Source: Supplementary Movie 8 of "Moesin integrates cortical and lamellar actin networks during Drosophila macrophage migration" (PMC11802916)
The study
The authors film macrophages (hemocytes) moving inside living Drosophila embryos and test the role of Moesin, the only fly member of the ERM (Ezrin, Radixin, Moesin) family, proteins that link cortical actin to the plasma membrane. Hemocytes have a flat lamella and a rounder cell body.

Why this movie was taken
It compares hemocytes in a control embryo (top panel) and an embryo carrying the moesin mutant allele PL106 (bottom panel, labelled MoesinMut) during their random developmental dispersal, seen on the ventral surface. Embryos are stage 15 unless stated otherwise. In both panels a hemocyte driver (Sn-Gal4) expresses LifeAct-GFP, which labels actin (green), and RedStinger, which labels nuclei (magenta; overlap with green looks white). Confocal whole-embryo imaging, one frame every 20 s; the printed clock (h:mm:ss) runs from 0:00:00 to 0:29:40. Scale bar 20 µm.

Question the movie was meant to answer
How do the distribution, shape and movement of hemocytes compare between control and moesin mutant embryos?

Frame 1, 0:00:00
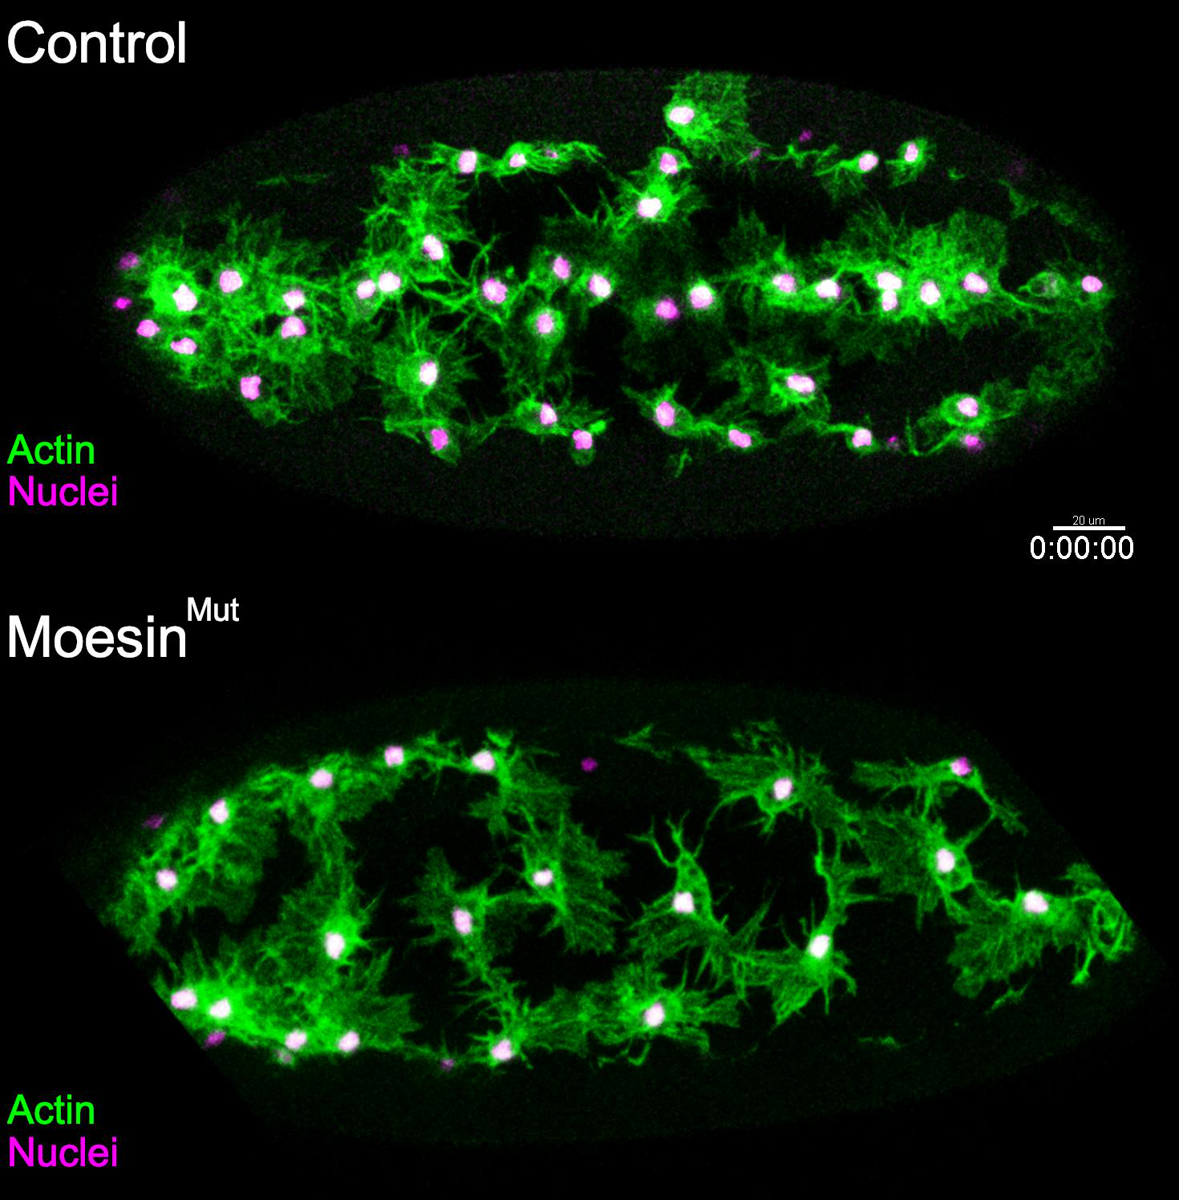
Hemocytes are the embryo's macrophages. Other work shows that they are born in the head, migrate along set routes that include the ventral midline, then spread beneath the ventral epidermis by crawling and by repelling one another on contact (contact inhibition of locomotion). Each cell crawls by polymerising actin in a thin, flat lamella, while the rounder cell body carries the nucleus and trails behind. Moesin, when active, ties cortical actin to the plasma membrane, so its loss could alter how protrusions form, where they are confined, or how the cell body follows.

In the control, hemocytes still occupy a midline file flanked by two lateral files, with a dense group at one end, probably the head. Dispersal is therefore under way but incomplete. LifeAct marks broad lamellae edged with fine spikes, and neighbours overlap along the midline. The mutant shows roughly half as many nuclei, no continuous midline file, and wider gaps. Its hemocytes do polarise and spread, so Moesin is not essential for building a lamella, but many look jagged or stretched, with several long arms. Fewer cells, altered migration or a slight stage difference could each explain this spacing; a single frame cannot show movement.

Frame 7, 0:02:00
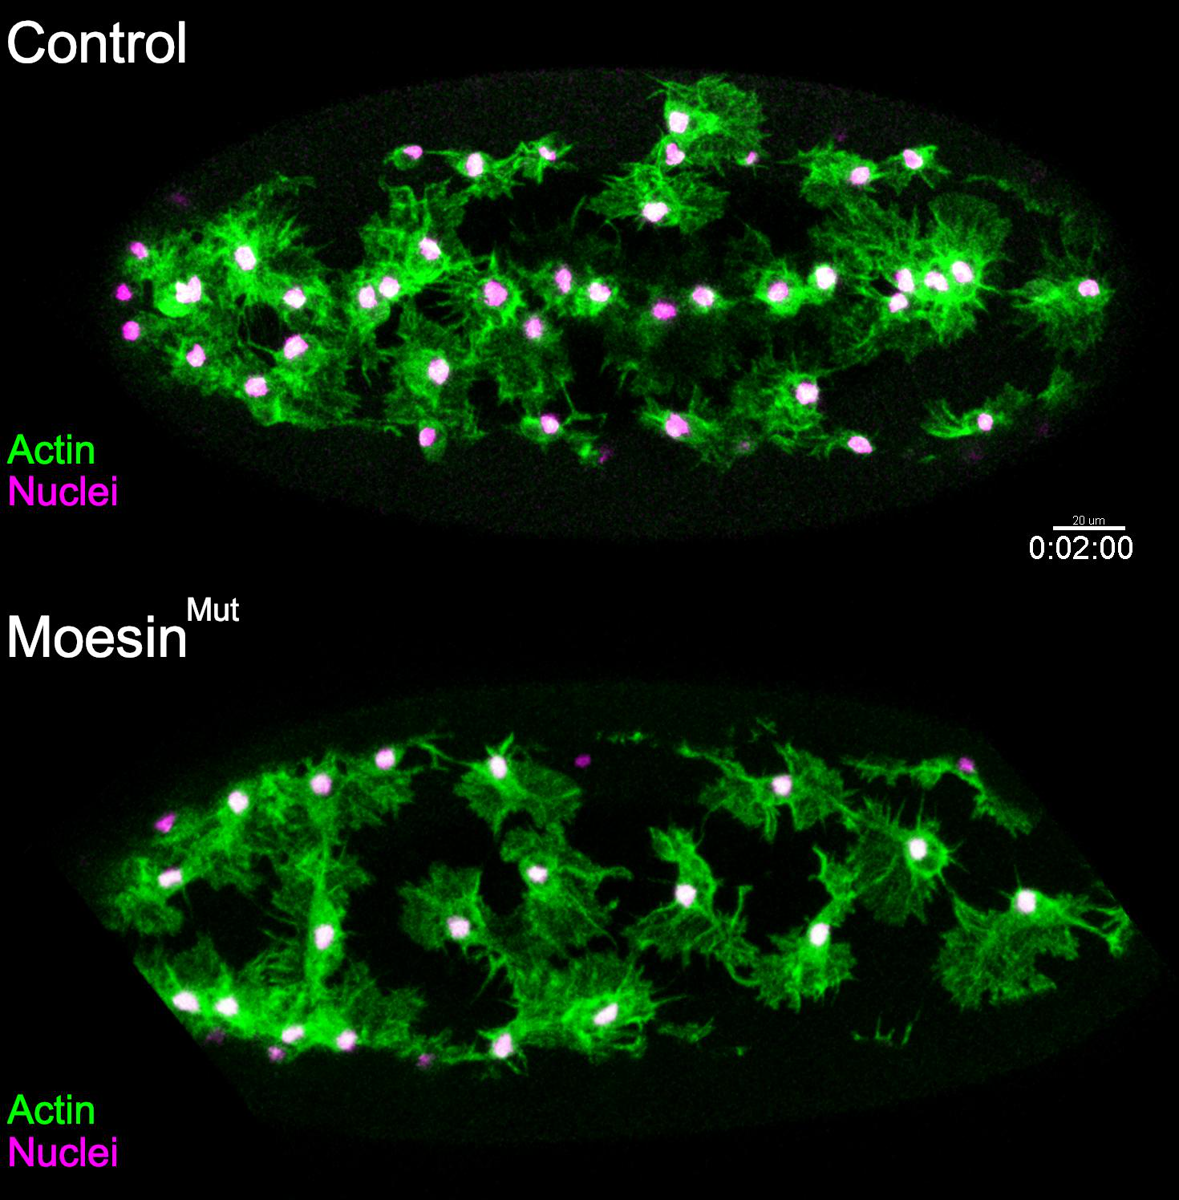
Both genotypes are remodelling their lamellae faster than they are redistributing, as actin assembles at some edges and is withdrawn from others. In the control most midline nuclei barely move, so the file persists, while spiky arms between neighbours shorten into fuller lamellae. One cell in the head-end group carries its nucleus about 7 µm outward behind a broad lamella, and a cell at one flank fades, probably crawling around the embryo's curve and out of focus.

Moesin mutant hemocytes are clearly motile. One moves its nucleus about 14 µm along the flank as its opposite side withdraws, further than most cells in either embryo. Two central cells pull apart from neighbours, one opening a rounded fan, which resembles contact repulsion, though two minutes cannot establish it. Another loses its long, branched arms, so the jagged shapes noted earlier are partly transient. Moesin is therefore dispensable for basic protrusion and retraction; the mutant's sparse layout is not simply due to immobile cells.

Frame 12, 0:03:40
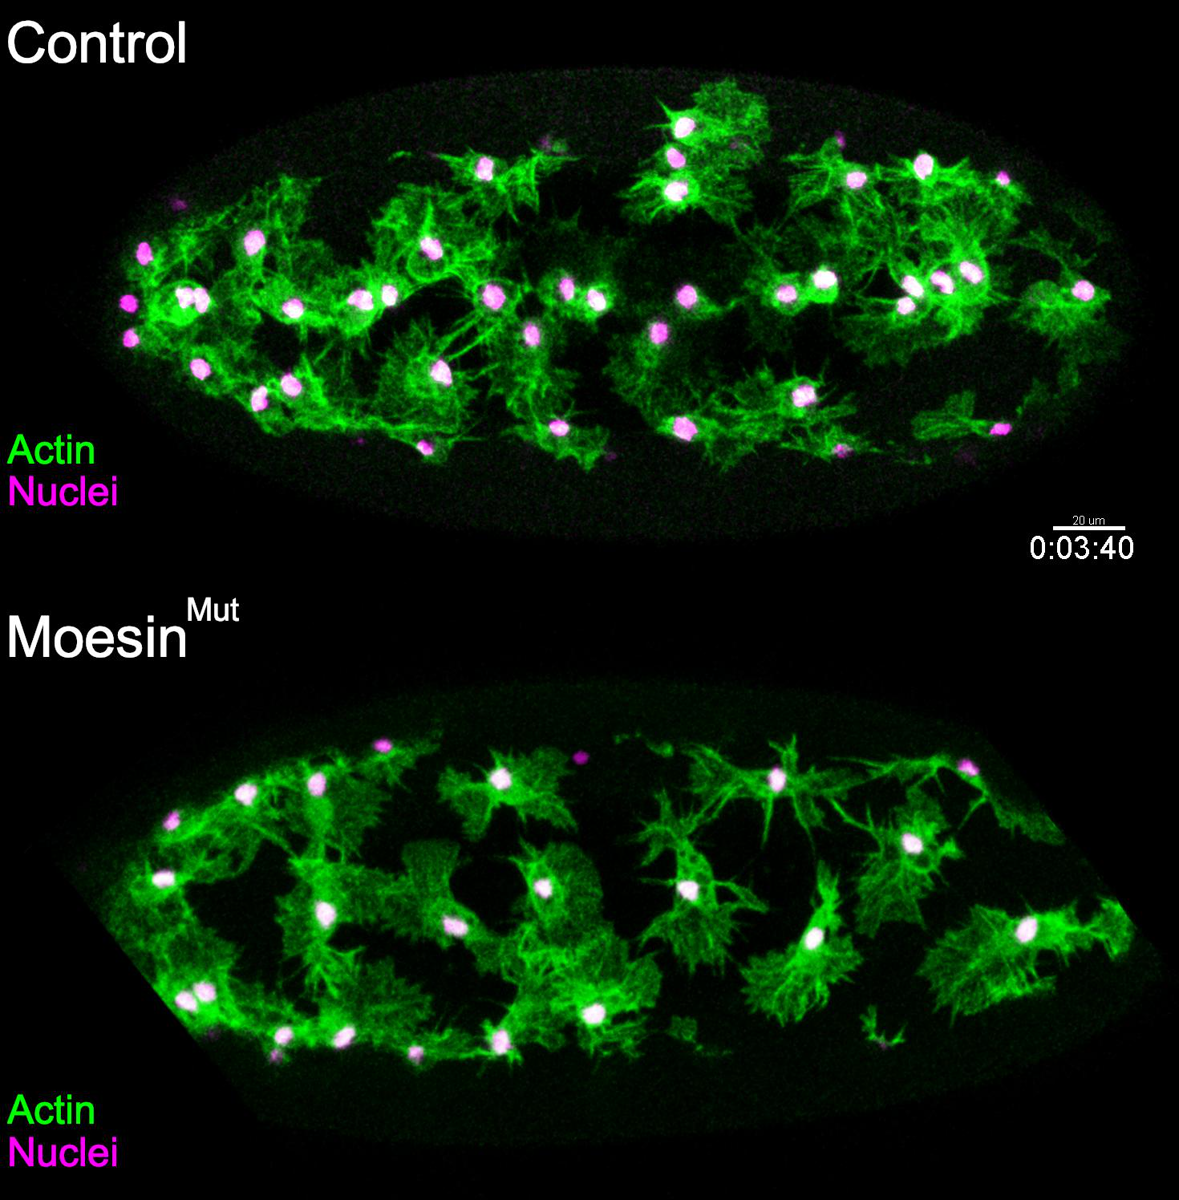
Cells in both embryos are breaking and remaking contacts, and they rearrange lamellae faster than nuclei. In the control, a flank hemocyte and the midline cells beside it lose much of their shared lamella over about a minute. A gap opens, edged by a dense actin band, while straight actin bundles still bridge to one midline neighbour. Other work shows that colliding hemocytes couple their cytoskeletons, build tension and then recoil (PMC4398973); this looks similar, but the nuclei have hardly separated. Dispersal continues elsewhere: one cell moves about 10 µm toward a flank, another about 8 µm outward to join a lateral pair, and one nucleus slips about 6 µm off the midline file.

In the mutant, a flank hemocyte draws thin arms taut against its neighbours, then collapses its fan into a spiky star. A central cell does the reverse, replacing branched arms with a smooth lamella. Moesin is thus not required to switch between these shapes. One mutant nucleus moves about 8 µm toward a neighbour, so not every movement is repulsive.

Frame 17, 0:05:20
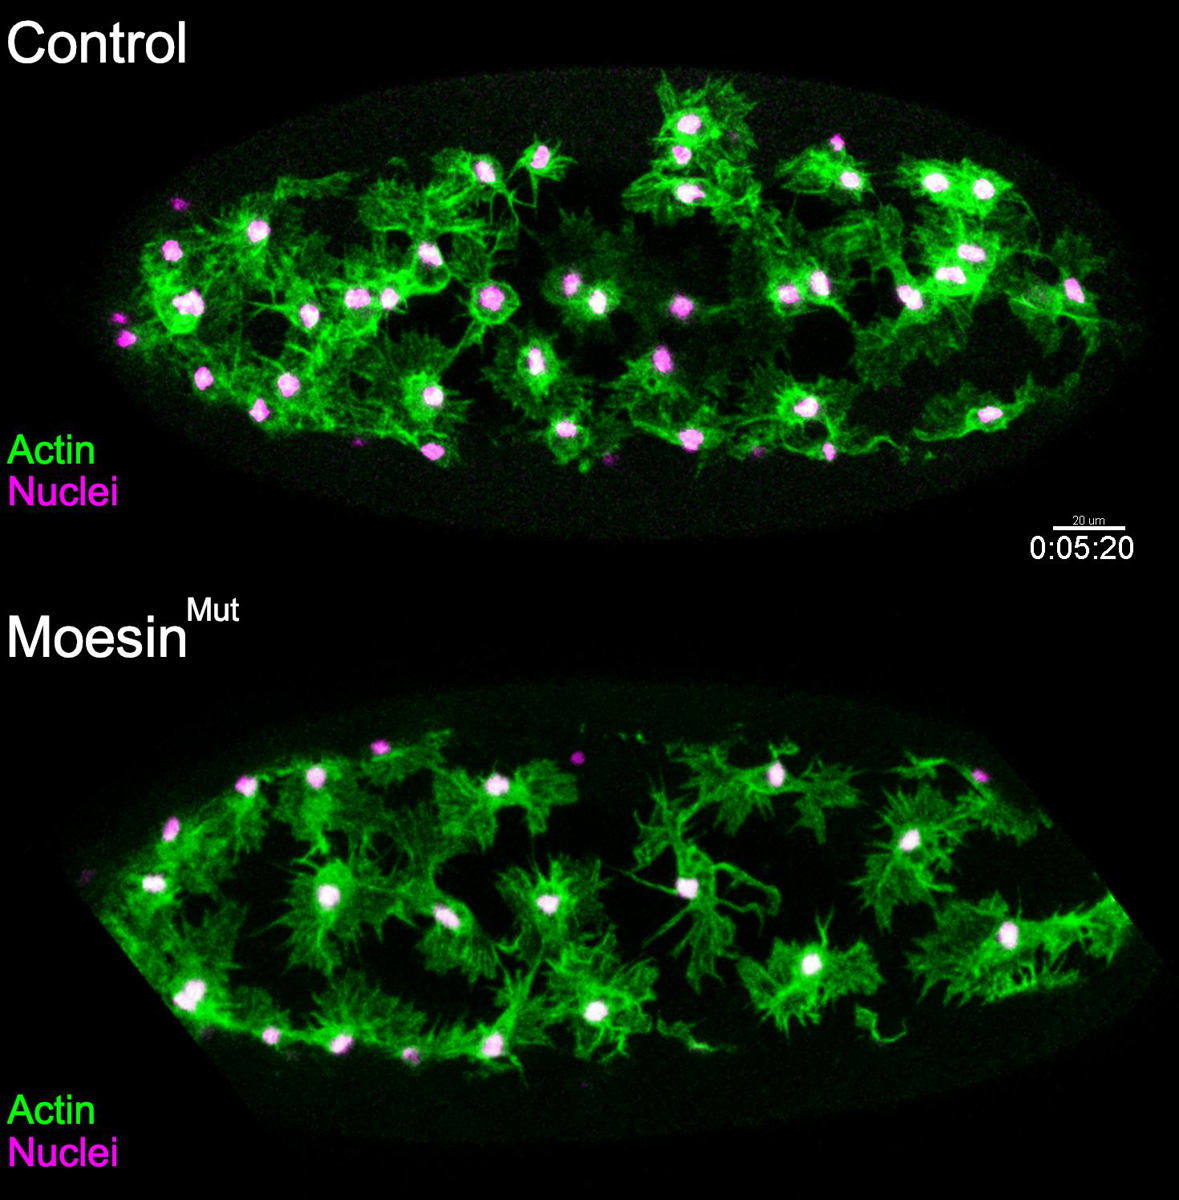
Contacts are now being stretched as cell bodies move apart. In the control, the flank hemocyte bridged to a midline neighbour by straight actin bundles moves its nucleus about 7 µm away, mostly within 40 s, so that the two nuclei part from about 26 to 31 µm. The bundles merge into one straight strand that still joins the cells at the end. This is therefore movement while tethered, not recoil after release; active crawling could be drawing the strand taut, but tension is not measured. Its partner stays put, with actin ringed around its cell body. Two further nuclei beside the midline shift about 7–8 µm outward, so the file is slowly loosening. A cell on the opposite flank sharpens into view, probably crawling in around the embryo's curve: traffic there runs both ways.

The mutant cells also disengage: two central hemocytes lose a shared lamellar bridge, one drawing in its broad fan, and several become separate, spiky cells. The starlike flank cell rebuilds lamellae, while a neighbour with long arms becomes more branched. Another withdraws its tall arm as its nucleus moves about 7 µm the opposite way, so cell-body translocation still works without normal Moesin.

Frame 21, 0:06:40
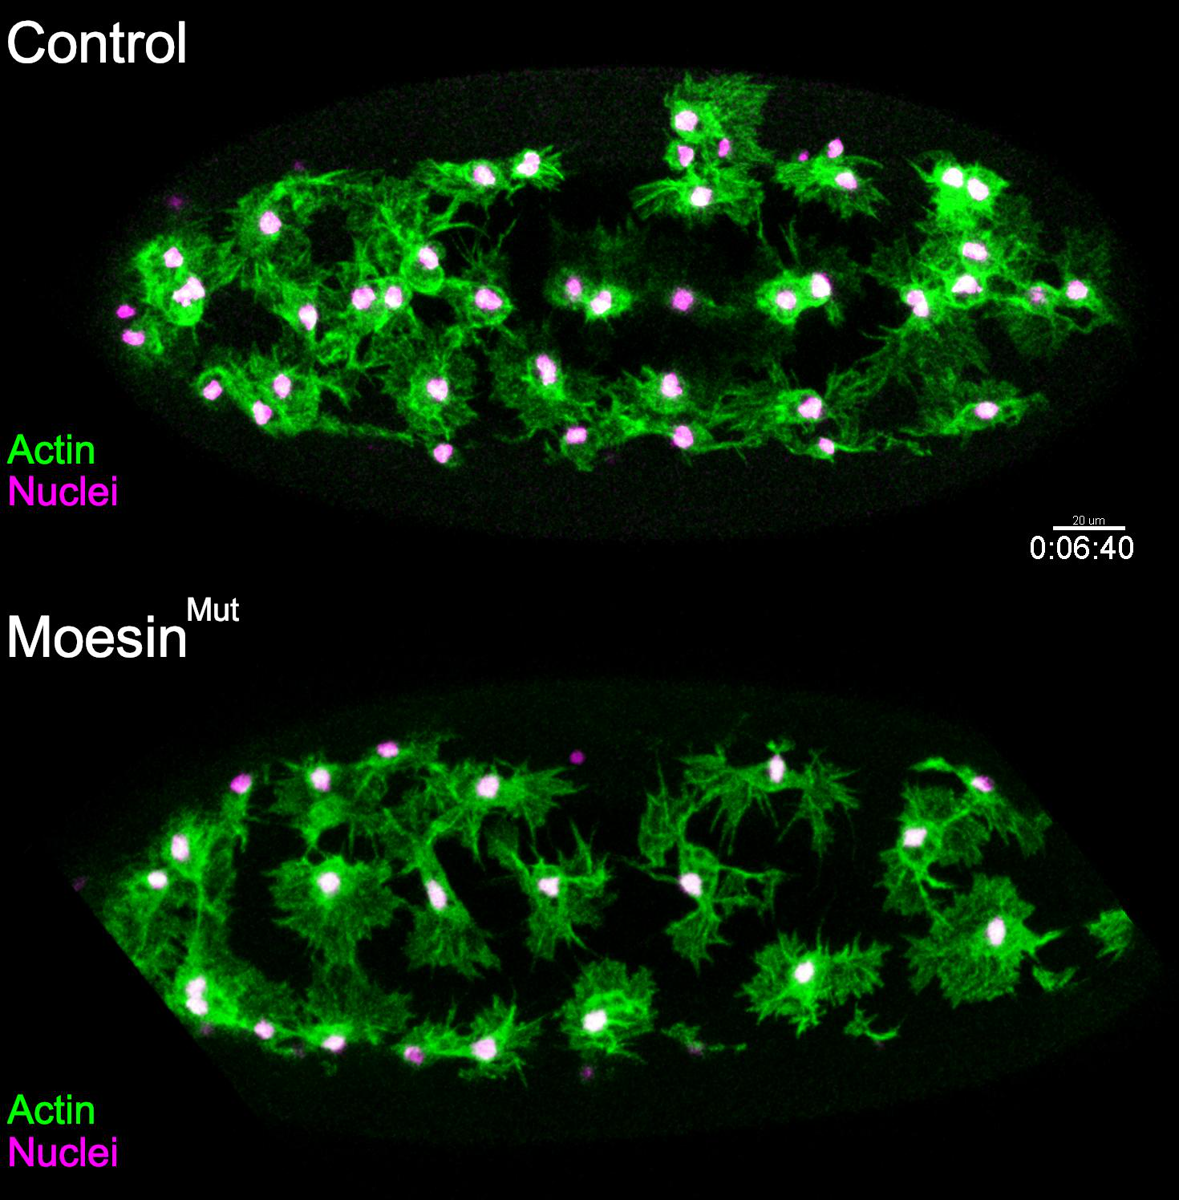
Control hemocytes are leaving the midline for the flanks while the few remaining there hold still. One nucleus travels about 7 µm outward at a fairly steady pace, and its lamella meets those of flank neighbours to form a more continuous strip. Three central midline nuclei stay nearly stationary, so file loosening reflects individual departures. The strand joining the tethered flank and midline cells persists while their nuclei drift back together by about 3 µm. It then disappears in the last 20 s without a jump in either nucleus, so this release shows no recoil; the midline partner's rounded body now bears short spikes. Extra nuclei appear among flank cells, perhaps moving into focus. Two neighbours nearer the other end draw about 7 µm closer, so movement is not uniformly outward.

In the mutant, two flank hemocytes lose their shared arms and one rounds up. Another breaks from a long strip and becomes a broad fan, with its nucleus shifting only 3 µm: shape recovery without much travel. A central cell narrows into a thick, actin-rich stalk while its elongated nucleus moves 7 µm along it, probably pulled by contractility behind anchored protrusions. The many-armed cell shortens its arms while its nucleus shifts under 2 µm.

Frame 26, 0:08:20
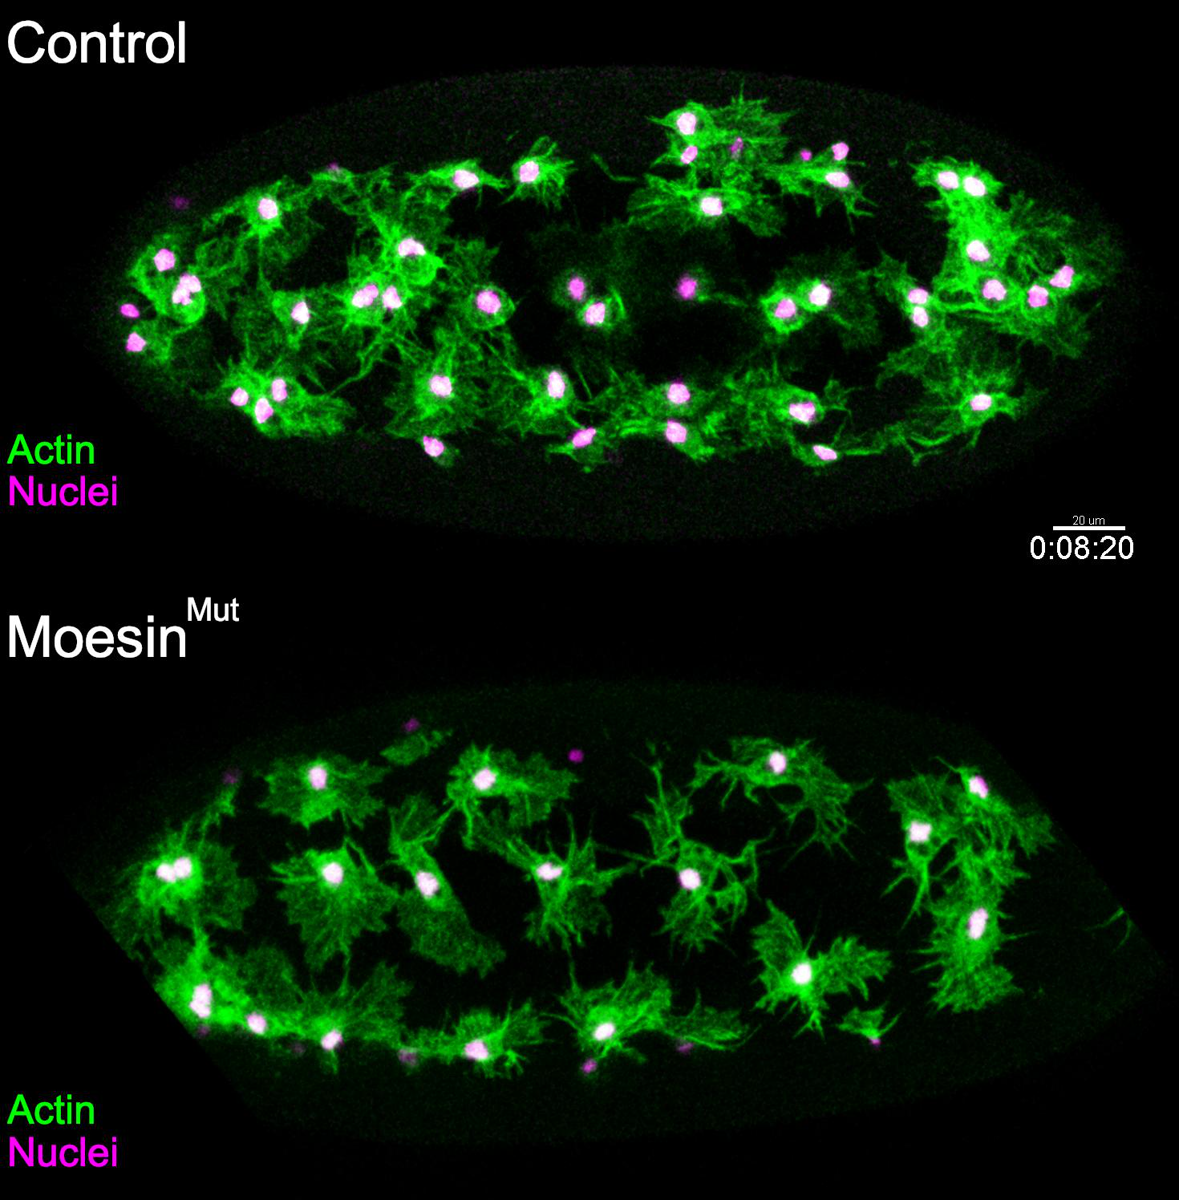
Hemocytes in both embryos are now exchanging contacts more than travelling, and the control's longer moves run along the body axis rather than outward. Its central midline nuclei stay within about 3 µm of their positions, while the actin ring around one cell fades and a neighbouring pair spreads a thin lamella. Near the head-end group, a flank nucleus moves about 8 µm along the axis to join two neighbours, and a dim one on the opposite flank travels about 10 µm the same way. At the far end, another shifts about 7 µm along the axis. Dispersal therefore looks like reshuffling among neighbours, not steady outward flow.

In the mutant, the actin-rich stalk broadens into a smooth elongated lamella and its nucleus slips on by another 4 µm, so that narrowing was transient. Two nuclei at one end close to touching within about a minute, and a large fan elongates into a strip against its neighbours as its nucleus moves 6 µm. One flank nucleus travels nearly 10 µm outward and dims, probably rounding the embryo's curve. Without normal Moesin, cells still meet and cluster; the many-armed cell's nucleus shifts only about 2 µm.

